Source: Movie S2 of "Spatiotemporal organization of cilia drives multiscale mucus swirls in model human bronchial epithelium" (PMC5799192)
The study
The authors grow human bronchial epithelium at the air–liquid interface, from endobronchial biopsies (control subjects, patients with asthma or COPD) or as commercial cultures. They measure how ciliated cells are distributed, how fast and in which directions their cilia beat, and how this relates to movement of the fluid on top.

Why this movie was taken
It shows, at the smallest scale, an isolated ciliated cell or group of neighbouring ciliated cells in such a culture. Single panel, transmitted light at 37 °C, greyscale, no fluorescent marker. The even grey background suggests that the average image was subtracted to bring out moving cilia, as the methods describe, but this is not stated for this movie. Ciliary activity was generally recorded at 250 frames per second; the rate and playback speed of this file are not given. There is no printed clock or scale bar. The donor group is not stated.

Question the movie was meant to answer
In which direction or directions do the cilia beat within a small isolated ciliated patch?

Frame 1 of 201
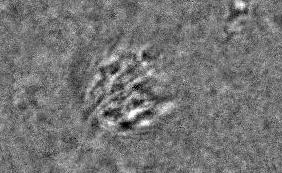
A multiciliated cell, or a few in contact, is beating within a human bronchial epithelium whose surrounding cells in view carry no clearly moving cilia. If the average image was subtracted, contrast marks what moves, so the quiet surroundings may be secretory, basal or immature cells, which stay invisible when still. From other work, each mature airway ciliated cell bears hundreds of motile cilia (PMC6504233), about 6–7 µm long. Axonemal dynein uses ATP to slide the microtubule doublets, bending each cilium through a fast, extended power stroke and a slower recovery stroke bent close to the surface, typically 10–15 times per second at 37 °C. Basal feet on the basal bodies, aligned by planar polarity and by flow, set the stroke direction, and only cilia that agree in direction push mucus efficiently.

Here the cilia probably lie in a leaning posture: their bright and dark streaks, likely cilia or small bundles seen from above, lie along one broad oblique axis, steeper on one flank and flatter on the opposite one. This suggests a partly shared axis with a fan, or cilia at different phases. One frame cannot tell a rest from a passing posture, nor power from recovery stroke, so the movie must show whether the patch beats in one direction or several.

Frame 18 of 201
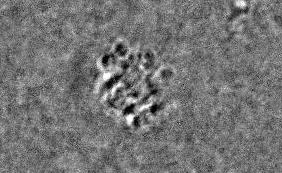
The cilia leave a nearly still, leaning posture and swing into a different phase of the beat, not all at once. For about the first half of the interval they lie as long parallel streaks that barely shift, so they were probably near a turning point or in the brief rest that airway cilia can show between strokes. The cilia at the edge beyond the steeper streaks then move first, and the opposite flank, with the flatter streaks, keeps its posture longer before breaking up too.

Long streaks shorten, those reaching beyond the patch fade, and rounded, rimmed spots appear along the first-moving edge. These are probably cilia or bundles now more upright and seen nearly end-on, though tips leaving focus could also produce rings. The delay is a phase difference across the patch; one departure cannot say whether the two parts are coupled or simply out of step. The shared oblique axis fits one main beat axis, but stroke direction remains unresolved.

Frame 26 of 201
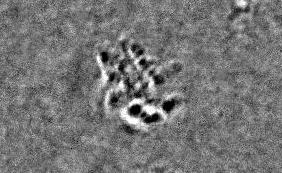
The lagging flank now joins the beat: its cilia leave the leaning posture, and their long streaks shorten into compact dark bodies with bright rims, probably bundles turning more upright or changing focal height. This supports the phase lag noted before. The change is quickest early in the interval, then slows into small adjustments, while the remaining streaks on the opposite side break into spots.

Several dark bodies on the lagging flank advance the same way, along or close to the shared oblique axis, and a separate outlying spot follows, drawing out into a faint streak as though that cilium were leaning over again. On the first-moving edge the spots shift less and not all alike. The lagging cilia thus seem to share one direction in this phase, but a common direction for the whole patch is not yet shown. The gradual movement could be recovery or the start of a stroke; only the return sweep will tell.

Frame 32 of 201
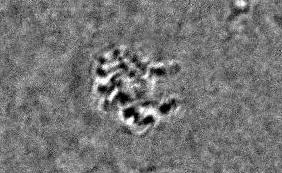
The first-moving cilia now swing quickly while the lagging ones only creep, so the patch remains out of step. At the start of the interval most cilia change little. Then the spots along the first-moving edge travel along that edge toward the lagging flank, fastest in the last few frames, and short parallel oblique streaks appear just inside them. These cilia are probably leaning over again after a more upright phase.

The large bodies on the lagging flank shift a short way, more nearly along the oblique axis, and lose part of their bright rims as they lengthen, which suggests a slow change of tilt or height. One bundle on the side away from the first-moving edge shifts slightly the opposite way to that edge and draws out.

The paths therefore differ in angle between groups. This could mean imperfectly aligned basal bodies, but also one shared beat seen at different phases, since recovering cilia swing sideways. Repeated cycles are needed to decide.

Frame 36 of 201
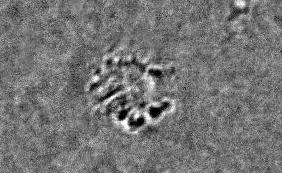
The cilia of the first-moving side now lean over together, while the rest of the patch holds a different posture. Their spots keep travelling along the edge toward the lagging flank at a fairly steady pace, shifting outward as they go. Just inside, separate compact bodies stretch and merge into thin, straight, parallel streaks along the shared oblique axis. These are probably extended cilia seen side-on, so this could be part of a power stroke, though a sideways recovery swing is not excluded.

The lagging bundles remain dark and rimmed but drift along the oblique axis. The outermost moves farthest, closing on its neighbours and joining its smaller companion spot. The bundle on the far side from the first-moving edge barely moves.

Both moving groups thus share a component of direction, although their paths still differ in angle. This favours broadly aligned basal bodies with a phase lag over opposing strokes, but only the return sweep can show whether the angular difference is a true difference in beat direction.

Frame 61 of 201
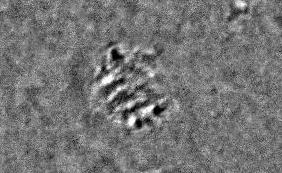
The patch completes its first visible cycle: its cilia settle back into the fanned, leaning posture of the start, pause, and begin again. The lagging bundles elongate quickly into parallel streaks, the outermost reaching beyond the patch along the oblique axis. Meanwhile the rimmed bundle on the far side, next to the outlying spot, which had barely moved before, swings across that axis toward the lagging flank, then disperses into streaks.

In other airway epithelia, cilia rest at the end of the power stroke. If so here, this quick extension is probably that stroke, and the earlier gradual movement mainly recovery. With the patch nearly still, the streaks remain steeper on the first-moving side and flatter on the lagging side. Because the same fan returns at rest, phase lag alone explains it poorly; divergent basal-body orientations now seem likelier.

Streaks then shorten and rimmed spots reappear on both flanks, with less delay between them than before. The lagging flank has thus gained on the other, either by chance or because it beats faster.

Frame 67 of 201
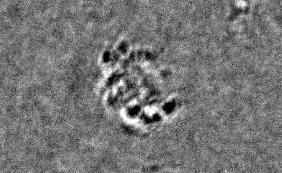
The cilia on both flanks leave the leaning posture nearly together, while those in the middle now lag. The flank bundles contract into compact, rimmed bodies, probably more upright or at a new focal height. The central bundles stay as parallel streaks along the oblique axis, shortening slowly and breaking into spots only at the end. The flatter flank was about ten frames behind at this stage of the first beat and is now only about two behind. Such catching up, with each group's path unchanged, would follow if that flank beats faster than the rest, although a chance shift in one beat is not excluded.

Bundles on the two flanks advance toward the same broad end of the oblique axis, quickest early and then slowing, but the path is steeper on the formerly first-moving side and flatter on the other, by roughly 50°. This matches the resting fan and, with both flanks at a similar phase, strengthens the case for a shared general direction with clearly divergent basal bodies. If this slow phase is recovery, the power stroke should run roughly back the other way.

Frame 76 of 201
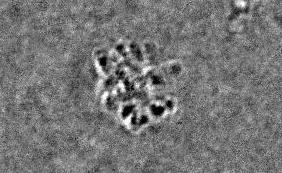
The flank cilia reach a turning point and start back, giving the return movement anticipated last time. Their bundles creep a little farther, almost stall, and then reverse, gaining pace in the second half of the interval. On the flatter-streaked flank, the outermost bundle closes on its neighbours, trailed by a small companion spot that has separated from it. On the steeper side, a dark bundle turns back down the edge toward that flank. Both paths resemble those of the earlier beat, which suggests a stable direction for each group rather than chance timing.

The middle still lags: its streaks break into compact spots, and the outlying cilium beside it keeps moving outward while the flanks reverse. Opposite movements at one instant therefore probably reflect phase, not opposed basal bodies.

The reversal may be the start of the power stroke, with dynein activity switching to the opposing doublets. However, the bundles remain short and rimmed, with no long extended streaks yet, so late recovery is not excluded.

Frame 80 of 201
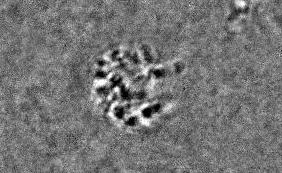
The flank cilia carry the return movement through at a fairly steady pace. On the flatter-streaked flank, the bundles travel together along a shallow path, the companion spot catches up and joins the outermost bundle, and two neighbouring spots merge. On the steeper side, a bundle moves down the edge toward that flank, with a second spot appearing behind it. The paths differ widely in angle, but both have a component toward the same end of the oblique axis.

Both groups repeat their earlier return, but not after the same time: the flatter flank was in this state about 41 frames earlier and the steeper side about 48. Each therefore probably has its own stable path, set by its basal bodies, and perhaps its own rhythm. The bundle beside the outlying cilium again runs differently, lengthening as it moves away from the flatter flank. Its path lies between the axes of the two flanks, so it is most simply still on its outward swing while the others return; sideways recovery is not excluded.

Flank bundles stay compact, so a fully extended power stroke is not yet evident.

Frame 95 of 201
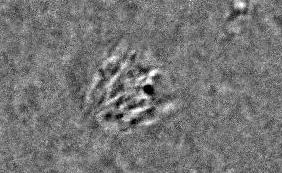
The patch now makes the extended stroke that was missing before, and its cilia return to the leaning fan for the second time. Cilia on the flatter flank, in the middle and along part of the steeper edge extend first, their compact bundles drawing out into parallel oblique streaks within the first few frames. The row at the far end of the steeper side stays compact until past mid-interval, then lengthens into steep streaks. This fast extension after slow creeping is probably the power stroke, ending in the posture where airway cilia often rest.

The bundle beside the outlying cilium is last. It swings back toward the flatter flank, fastest just after mid-interval, and becomes one compact dark body. Its path is steep but has a small component toward the same end of the oblique axis, so its earlier contrary movement now looks more like late phase than opposed beating. The recurring fan still favours divergent orientations. Dark spots at the near end of the flatter flank may mark the next beat starting there.

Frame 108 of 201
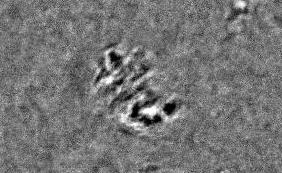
The flatter flank now starts the third visible beat and leads it, so the lag order of the first beat has reversed. The dark spots at its near end did announce this. Its streaks contract into compact, rimmed bundles that advance along the same shallow path as before, the outermost slowing toward the end, which fits the slow phase I read as recovery. The far end of the steeper side follows from about mid-interval, its bundle taking a steeper path toward the same end of the oblique axis.

The middle still holds its leaning streaks. The bundle beside the outlying cilium lost its compact shape early and settled into streaks along the oblique axis as the flatter flank departed, which supports late phase over opposed beating.

Each group keeps its path while the timing changes, as expected if basal bodies fix direction and the groups run at different rates. The flatter flank restarts about every 41 frames and the far steep end about every 48, roughly 6 and 5 Hz if the file kept 250 frames per second, which is uncertain. The flatter flank has therefore overtaken it, as weakly coupled neighbouring cells with different rhythms would do.

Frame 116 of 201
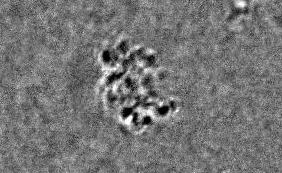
The flatter flank has passed its turning point and starts back while the rest of the patch is still leaving the leaning posture. Its inner bundles drift back along the shallow path; the outermost nearly stalls, then closes on them in the second half of the interval, trailed by a companion spot. The same reversal, companion included, came about 40 frames earlier, which supports a steady period and a reproducible path for this group.

On the far end of the steeper side, two bundles still advance on their steep path, slowing late. The middle goes last, its streaks breaking into compact spots from about mid-interval, except for one edge bundle that stays oblique. The middle thus lags both flanks, as in the second beat, so phase does not simply sweep from one flank to the other. Flank and steep edge now move oppositely, which their timing explains without opposed basal bodies.

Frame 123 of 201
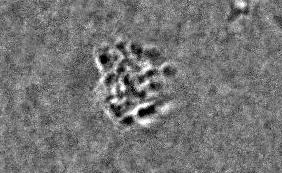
The patch now shows three phases of one beat side by side. On the flatter flank, the cilia accelerate through the return and begin to extend: the outermost bundle fuses with its companion and draws out into an oblique body, two inner spots merge, and a thin parallel streak appears just inside. This extension comes about 40 frames after its counterpart in the previous beat, so it is probably the start of the power stroke on a steady cycle.

The far bundle of the steeper side stalls early, then reverses down its edge, gaining pace late; it trails the flatter flank by several frames. The middle still advances the other way: the edge bundle that had stayed oblique breaks into compact spots, while the outlying cilium and its neighbours move outward and become better defined.

Each group thus reverses at its own time, again favouring phase differences over opposed basal bodies, while the unequal path angles persist.

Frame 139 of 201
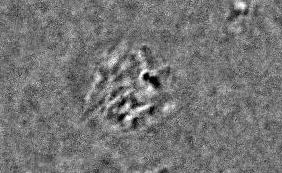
The patch completes its third visible extension as a sequence, and most of it ends in the leaning fan again. The flatter flank draws out first and holds its streaks for about ten frames. The steeper edge's compact bundles keep moving down that edge, and by mid-interval they and the middle lengthen into streaks overhanging the patch at the end toward which the returning bundles travelled. The far row follows last with steep streaks. Such reach in that direction supports reading this as the power stroke, with a broadly shared direction.

The middle left its leaning posture last, yet extends before the far row, so groups probably differ in how long they stay compact. The bundle beside the outlying cilium again trails. It moves back toward the patch and slightly toward the flatter flank, then darkens into a paired compact body, as it did about 49 frames earlier. Its cycle is thus longer than the flatter flank's 42 frames, so its delay behind that flank is growing.

Late on, the flatter flank breaks into dark spots, probably starting the next beat before its neighbours finish. The recurring fan still favours divergent basal bodies.

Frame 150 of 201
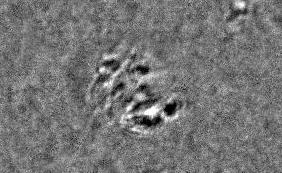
The flatter flank starts its fourth visible beat while the side with the outlying cilium is still finishing the third. The flank's dark spots thicken into rimmed bundles. The outermost travels outward at a fairly steady pace along its usual shallow path, and the lower one follows and lengthens late. This restart, roughly 42 frames after the last, again fits a steady cycle.

Meanwhile, the paired body beside the outlying cilium shrinks to one spot, moves toward the flatter flank and fades, probably as it leans over. The outlying cilium runs back into the patch close to the oblique axis, and a bundle farther along that edge follows on a steeper path. All three have some component along the return direction of the earlier beats, so their movement against the flatter flank is best explained by late phase, although their angles still differ.

The middle stays largely streaked. The far end of the steeper side leaves its leaning posture only in the last few frames, forming compact, rimmed bodies. It last held this posture about 47 frames ago, so the flatter flank leads again, by about five frames more than in the third beat, as two different rhythms would require.

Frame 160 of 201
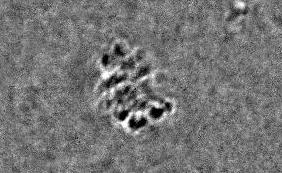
The flatter flank passes its turning point and starts back while the far end of the steeper side is still advancing, so two parts of the patch move oppositely at once, again by timing. The flank's outermost bundle nearly stalls for the first few frames, then returns along its shallow path, fastest at the end, with its companion spot trailing. The lower bundle divides, and its leading part rounds up and moves ahead the same way. At the far end, leaning streaks contract into a rimmed bundle that climbs its steep path throughout, and a second compact body appears behind it late.

The middle keeps its streaks longest, breaking up mainly in the last few frames, while the bundle beside the outlying cilium stays oblique. The order is that of the third beat, but the lead is longer: the flatter flank was in this state about 42 frames earlier and the far end about 47. Timing therefore slips steadily, as expected of groups beating at different rates with little coupling, instead of holding a fixed lag. Each group's repeated path still points to fixed basal bodies whose directions differ between groups.

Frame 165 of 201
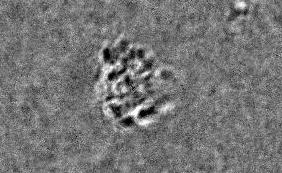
The flatter flank carries its fourth return through at a nearly even pace and is now probably entering the power stroke. The companion spot moves faster than the outermost bundle, catches it, and in the last two frames the pair draws out into one oblique body. The two-lobed lower bundle condenses as it travels, and the leading bundle spreads and loses contrast, as if its cilia were tilting over. The same fusion and extension came about 42 frames earlier, so the cycle stays close to regular.

At the far end of the steeper side, the edge bundle still creeps up its path but is slowing, while the one behind it fades outward. The middle breaks from streaks into compact spots, and the outlying cilium sharpens and shifts slightly outward. Opposite movements again reflect timing.

Even within the flank, paths differ slightly: the outermost bundle follows the oblique axis, whereas the inner two run flatter or tilt the other way. Orientation may therefore vary among neighbouring cilia, though changing tilt could also bend these paths.

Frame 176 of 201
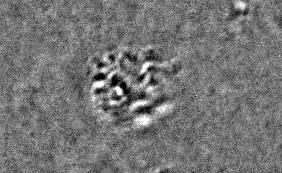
The flatter flank finishes its fourth extension while the far end of the steeper side only now turns back. The flank's outermost pair becomes parallel oblique streaks within the first few frames and then barely changes, as the lower bundles fade. A short movement followed by a hold fits the end of a power stroke and the rest position.

At the far end, the edge bundle nearly stalls, then reverses down its edge and outward, gaining pace late, with further spots behind it. It ends flattened, as though its cilia were starting to lean. The same stall and reversal came about 47 frames earlier on the same steep path. It now trails the flatter flank's turn by about 14 frames, compared with about nine in the third beat, so the path repeats while the lag grows. Some central bundles also shift toward that edge late, while the outlying cilium moves outward, then loses its round outline and draws out.

The returning groups share a component of direction with the flatter flank's return, but along paths up to about 50° apart, supporting one broad beat direction with fixed differences between groups.

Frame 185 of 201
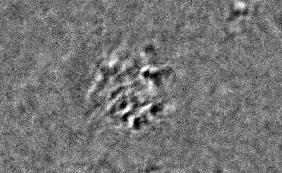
The patch makes its fourth extended stroke in sequence, and most of it falls back into the leaning fan. At the far end of the steeper side, the bundle that had just reversed speeds along its edge, drawing out within about five frames into steep streaks that reach past the patch. These then hold their position and fade slightly, again fitting a power stroke ending at rest. The middle follows: its compact bodies shift the same general way and give way to parallel oblique streaks, with the spots farther along the steeper side lengthening last.

The bundle beside the outlying cilium trails, condensing into the same paired body seen about 48 frames earlier and shifting slightly back toward the patch, so its cycle stays slower than the flatter flank's. The flatter flank holds its streaks until about mid-interval, then breaks into dark, rimmed bodies, probably starting its fifth beat before its neighbours have finished.

The steeper streaks have recurred at their old angle while the timing between groups has shifted. Phase therefore cannot set the angles, which favours fixed divergence among basal bodies within one broad stroke direction.

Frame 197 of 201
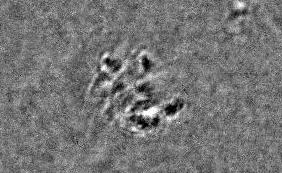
The flatter flank is in its fifth visible beat, and the side with the outlying cilium is only now finishing its fourth. The flank's outermost bundle advances along its usual shallow path at a fairly steady pace, slowing and lengthening late, while the lower spots join into one broad, rimmed body. This again looks like the slow phase, probably recovery.

Meanwhile, the paired body beside the outlying cilium condenses to one spot, moves toward the flatter flank and fades next to a thin streak, probably as its cilia lean over. The outlying cilium darkens and runs back into the patch late. At the far end of the steeper side, leaning streaks contract into compact, rimmed bodies in the last few frames; the middle stays largely streaked.

The same order came about 44 frames earlier on the flatter flank, about 46 at the far steep end and 48 or more beside the outlying cilium. The lead therefore still grows, but by only about two frames instead of five or six, which could be ordinary jitter or a weak pull between groups. Neighbours moving oppositely are best explained by late phase, while the repeated difference in path angle suggests one broad beat direction with divergent basal bodies, though tilt and focus could contribute.

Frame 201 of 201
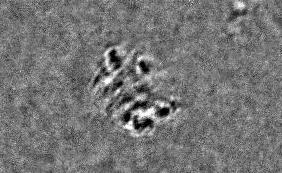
The flatter flank turns from the slow phase into its fifth return, while the far end of the steeper side is still advancing. The flank's outermost bundle moves back along its shallow path and leaves its companion spot trailing, so the late lengthening in my last note was probably the two starting to separate. The broad lower body divides, and its leading part rounds up and shifts the same way. The far bundle climbs its steep path and condenses, the middle keeps its oblique streaks, and the outlying cilium creeps a little farther into the patch.

The flatter flank was in this state about 44 frames earlier and the far end about 46, so the order holds to the end, though the fifth power stroke is not recorded. Overall, each part of the patch keeps one axis, but the axes fan by about 50° within one broad direction, and opposite movements between neighbours mostly reflect timing. The different rhythms suggest more than one cell. In other airway epithelia, such divergence weakens mucus transport, but no flow is measured here.

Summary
A small group of human bronchial multiciliated cells beats among neighbours without clearly moving cilia. Only at the field's edge does a faint signal repeat about every 38 frames, probably from a further cell outside the view. Dynein-driven bending carries the cilia through a repeating cycle. They lie in a leaning fan of parallel streaks (frame 1), then gather into compact, rimmed bundles that move outward, probably in recovery. They reverse and sweep back about 1.3 to 1.8 times faster, extending into the fan, probably the power stroke. The flatter-streaked flank rests near frames 6, 46, 87, 128 and 172, the steeper side near 45, 93, 140 and 187.

The patch does not share one rhythm. The flatter flank repeats about every 42 frames, the steeper side and middle every 47–48, and the side with the outlying cilium about every 50: roughly 6, 5.3 and 5 Hz if the file kept 250 frames per second, which is unconfirmed. The flatter flank therefore turns about five frames after the steep end in beat one, nearly with it in beat two, about nine before it in beat three and 14 before it in beat four. Each group keeps its path while this timing slips, as expected if basal bodies set direction and separate cells set their own rate. In zebrafish nose, patches of one beat frequency match single cells better than the surrounding carpet (PMC9940908).

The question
The movie answers this largely. Each part of the patch beats back and forth along one stable axis, and the parts share a broad direction, with no convincing opposed beating. They are not closely aligned: the flatter flank's axis and the steeper side's differ by about 50°. The axis steps abruptly at the border of the flatter flank, where the rhythm also changes, but turns gradually within the steeper side and toward the outlying cilium. Returning groups keep a common component of direction (frames 76–80, 123–139, 165–185). The fan recurs at rest (frames 1, 46, 92) and the paths persist while phase slips, so phase does not explain the spread. Opposite movements at one instant (frames 116, 160, 201) fit timing. Tilt, focus and sideways recovery could exaggerate the angles. Power and recovery strokes are inferred from speed and posture, so the absolute stroke direction is less certain than the axis.

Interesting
1. Touching groups of cilia keep different rhythms, so one overtakes the other. Coupling between them must be too weak to lock them over four beats. I am confident of the slip, but not of why it slowed in the last beat (44 against 46 frames), which may be jitter or a weak pull. Longer recordings at several fluid viscosities, with phase tracked per bundle, would test it.

2. Rhythm and axis change across the same border. The flatter flank is probably a separate cell with its own basal-body orientation. In disorganised bronchial cultures, patches of neighbouring cells 10–20 µm across share a beat direction (PMC7242329), so a step between neighbours would mark a polarity border. I am confident of the border, but not that it is a cell boundary. Labelling cell borders, basal bodies and basal feet in the same patch after filming would decide.

3. Many cilia move as compact bundles, and one companion spot repeatedly separates from the outermost bundle and rejoins it. Hydrodynamic grouping, mucus tethering or optical overlap could explain this. I am confident that the pattern repeats, but not of its cause. Washing off mucus and imaging single labelled cilia through focus would separate these.

